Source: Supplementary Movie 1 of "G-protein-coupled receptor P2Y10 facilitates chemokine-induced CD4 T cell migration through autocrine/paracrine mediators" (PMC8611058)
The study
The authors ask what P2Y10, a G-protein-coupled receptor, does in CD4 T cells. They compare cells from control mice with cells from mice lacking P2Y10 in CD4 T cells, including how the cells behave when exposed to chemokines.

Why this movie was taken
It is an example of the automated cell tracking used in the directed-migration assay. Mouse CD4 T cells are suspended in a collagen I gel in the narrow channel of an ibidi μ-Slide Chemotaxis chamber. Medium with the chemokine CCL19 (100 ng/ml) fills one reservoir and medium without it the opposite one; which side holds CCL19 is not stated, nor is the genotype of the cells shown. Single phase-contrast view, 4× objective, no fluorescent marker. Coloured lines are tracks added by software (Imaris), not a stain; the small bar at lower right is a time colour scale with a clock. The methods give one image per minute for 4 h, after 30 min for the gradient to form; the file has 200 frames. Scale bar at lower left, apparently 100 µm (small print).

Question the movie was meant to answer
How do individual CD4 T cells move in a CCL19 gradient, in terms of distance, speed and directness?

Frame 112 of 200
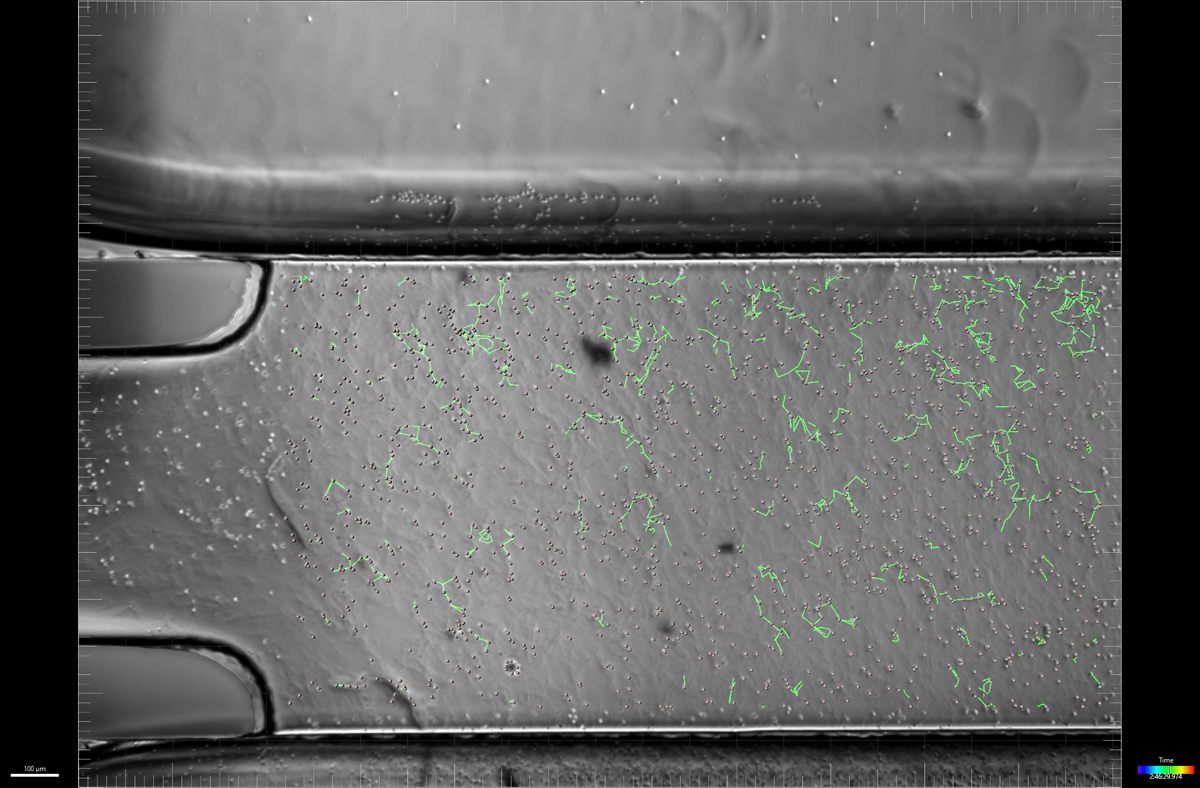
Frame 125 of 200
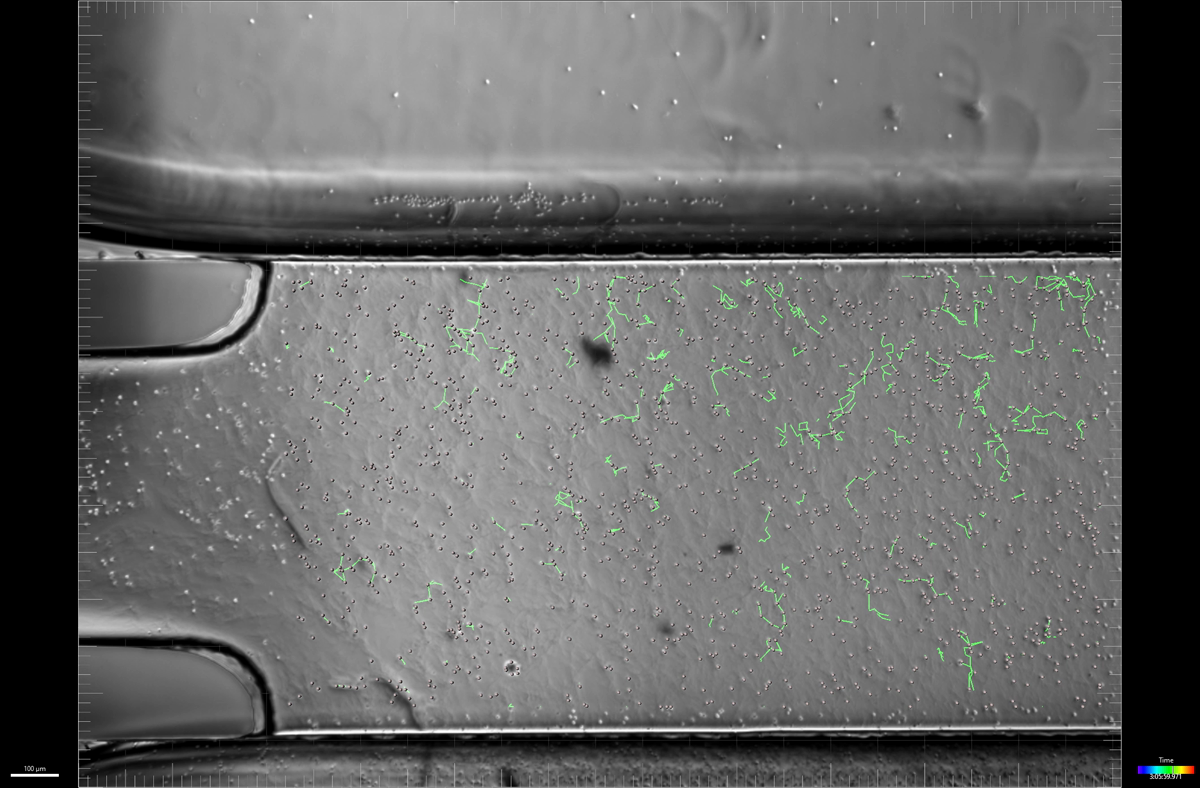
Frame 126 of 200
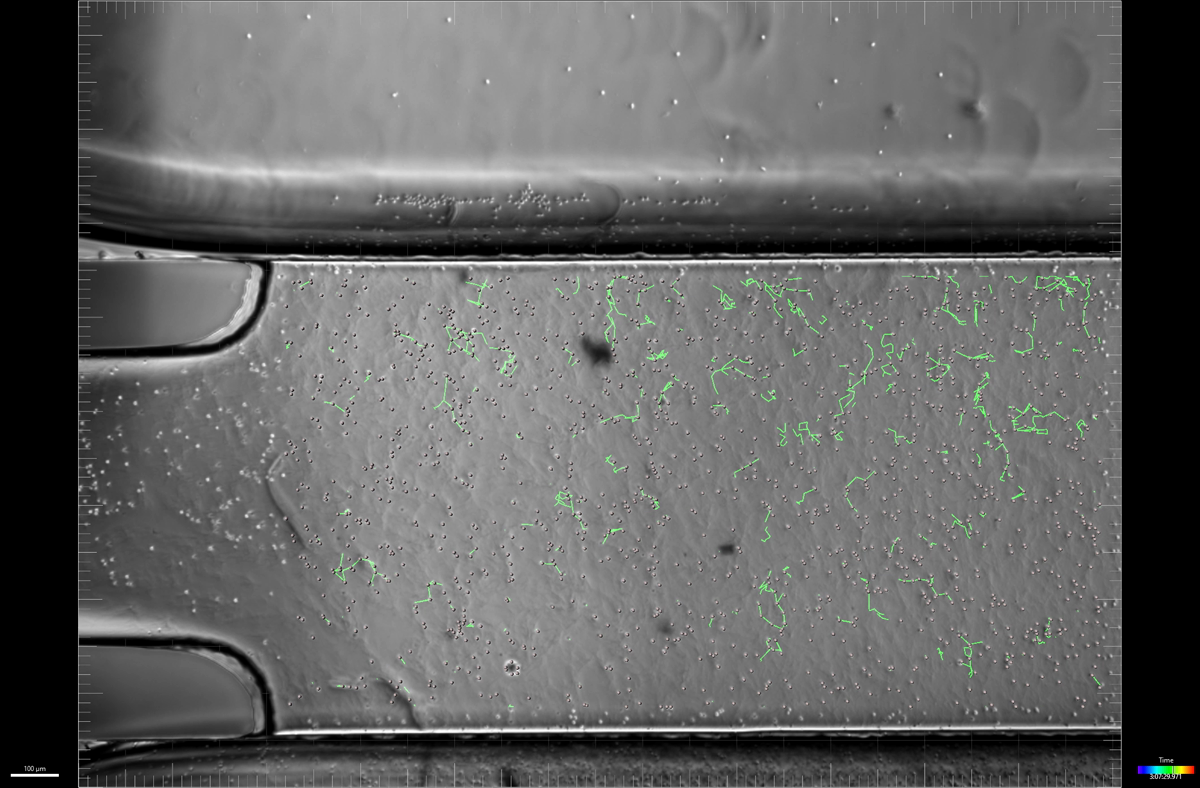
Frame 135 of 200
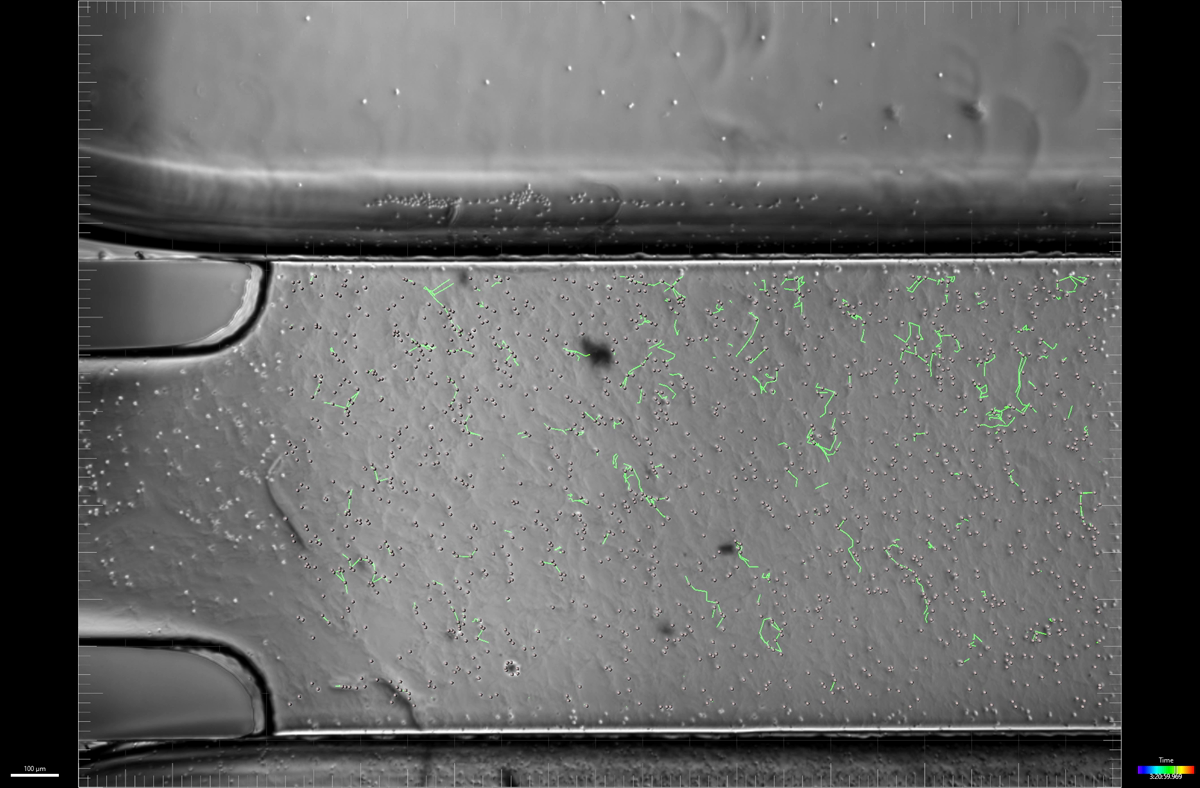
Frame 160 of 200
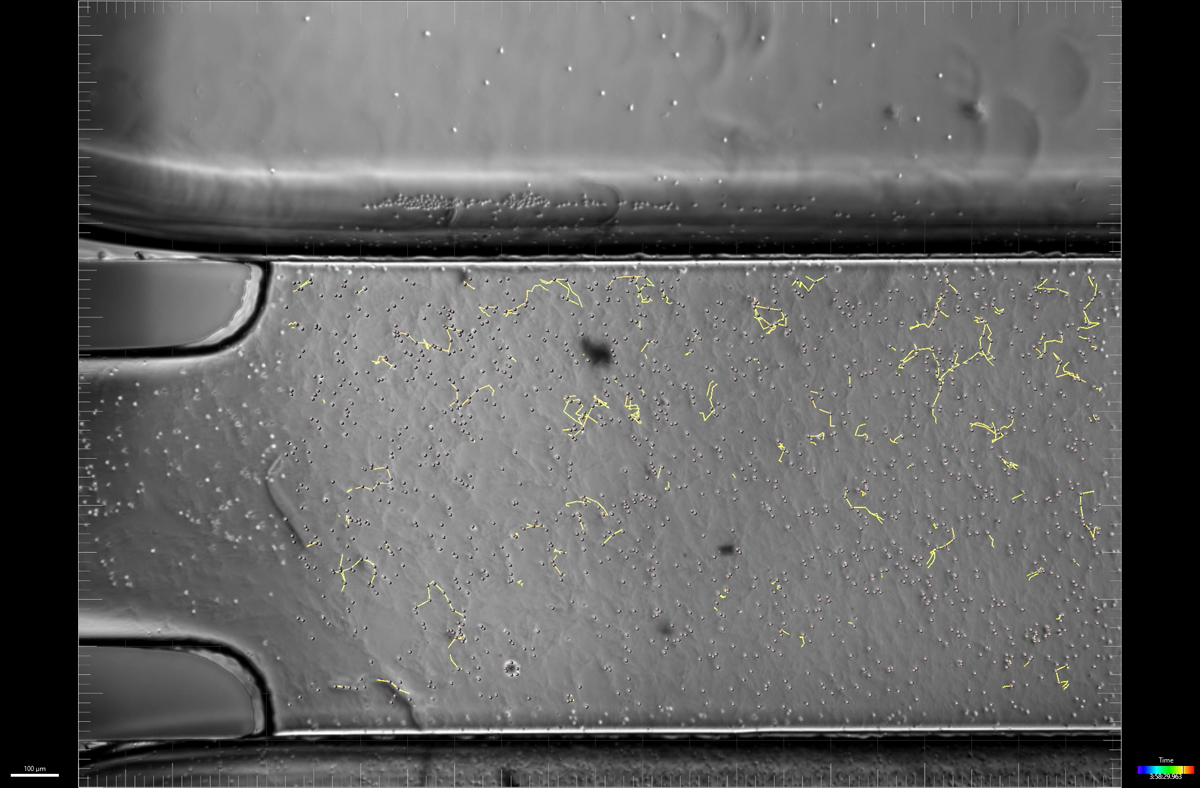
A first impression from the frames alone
The row has a fixed end that bodies seem to approach from both directions along the foot. Seen: the port-side end of the row stays in nearly the same place from about frame 103 onward, although bodies keep sliding toward it from the side away from the port. The row thickens and closes its gaps instead of lengthening toward the port. Single bodies on the port side of that end also appear to move the opposite way, toward the row (frames 135 to 143, and probably 165 to 177). A uniform current along the foot toward the port does not explain this; a convergence point does. Inference: this could be a stagnation point of slow convection, a low spot in the chamber, adhesion to an existing clump, or attraction of live T cells to the clump through released mediators. The 7 to 10 µm per minute slide is within crawling range, so active gathering is not excluded. The background and earlier notes do not explain the fixed end.

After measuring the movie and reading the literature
Loose cells drift passively into a chamber groove
Loose cell-sized bodies in the side reservoir drift towards one stretch of the gel's edge from both sides, slowing as they come, and most probably collect there passively rather than by seeking each other out, though no bead or dead-cell control exists to prove it.

The cause is untested: there are no beads, fixed cells or viability dye, and only one movie. The observation itself holds. Cell-sized bodies gather in a row along the foot of the reservoir's shoulder. Its port-side end stays at a median x of 367 for 100 frames, creeping only about 11 µm per 100 frames towards the port. All 7 port-side tracks (probably 6 bodies), chosen without regard to direction, run right into the row; single bodies can be followed by eye. On the far side 128 of 128 non-stuck windows run left. So motion does converge, and a one-way current is excluded. The first reader's 'fixed point' is better called a resting zone about 400 µm long, and the line itself shifts 30-40 µm towards the channel. Within the end of the pile bodies jostle both ways and spread slightly outward. The clock shows 90 s per frame.

What gathers them? The strongest clue comes before they reach the foot. In 40 linked bodies still crossing the reservoir, sideways velocity already points to the zone: 32 of 32 beyond x 370 drift left, and 6 of 8 short of it drift right with 2 nearly still (Spearman -0.91). Speed is greatest far away and falls to zero near the row's end. The pattern was there before frame 90 (12 bodies, -0.82), and 4 of 4 crossers at frames 52-66 showed leftward drift before the port-side pile had formed. These crossers move at a median 31 µm/min, above the paper's gel-cell mean. I infer a broad low stretch or slow converging current that sweeps loose bodies together; the two cannot be told apart in one focal plane.

One measurement points the other way. Port-side speed rises with the number of bodies already in the pile (6 bodies, Spearman 0.82, p = 0.046), as attraction would predict, though not significantly nearer the row (p = 0.33). On the far side speed instead falls as the row grows. Half the moving detections were not linked. Active gathering is therefore unlikely but not excluded.

The paper's Methods, Figs 3-6, supplementary text, movie description, and the searched review and reporting passages do not mention these bodies. The chamber paper expects no flow in a sealed chamber but warns of bubbles and evaporation. T-cell swarming is known and looks different. This is an ordinary physical effect of the chamber, useful at most as a caution.

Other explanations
Attraction of live T cells to the clump by released mediators (about 4%). For: port-side speed rises with clump count (6 bodies, p = 0.046); speeds along the foot overlap crawling. Against: convergence in crossers before the port-side pile existed (4 of 4); speed greatest far away; right-side speed at fixed x falls as the row grows (Spearman -0.56, -0.62, -0.29 at three positions, overlapping samples). Needed tests, not possible here: fixed cells, receptor block.
Adhesion to an existing clump as sole cause (about 3%). For: stuck bodies at x about 500-545 precede the second thickening. Against: inward motion from hundreds of µm away. It may help retain bodies.
CCL19 chemotaxis along the foot (about 1%). Against: the gradient is meant to run across the channel and motion runs both ways along it.
One-way current stopped by an obstacle: rejected; 7 of 7 port-side tracks run the other way and no obstacle is visible.
Stage or repeat-frame artefact: rejected.

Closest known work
PMC3118187 (opened at matching passages), the µ-Slide Chemotaxis chamber paper: same chamber (0.8 mm reservoirs, 70 µm channel). It says no convection or flow appears without external pressure, but warns that bubbles and evaporation cause flow. Left over: it does not, in those passages, describe loose bodies collecting from both sides beside the channel.
PMC7669268 (opened at matching passages), cytotoxic T-cell swarming by CCL3/CCL4: also T cells converging, but actively onto target masses in collagen; here converging drift precedes the pile.
PMC6909357 (opened, searched for drift, convection and reservoir; no match).
PMC11195982 (search opening only): sedimentation of cancer cells in gels, attributed to active migration.
What is left as new is only a local handling detail of this chamber, not biology.

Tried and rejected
My first draft said port-side speed does not follow clump size; the test contradicts that at one of two positions, so the claim is withdrawn. I also first counted 7 port-side bodies; two tracks are probably one body. A single straight-line velocity profile was dropped because its zero fell at x about 246, left of the true end. The plain tracker used on gel spots gave median straightness 0.36 on the foot with stuck bodies included, below the 0.40 in the gel (12.7% against 0.7% of windows above 0.9), so gel-versus-foot straightness is not used as evidence. Looked for an obstacle at the end: none seen. Local maxima undercount packed bodies, so clump counts are lower bounds.

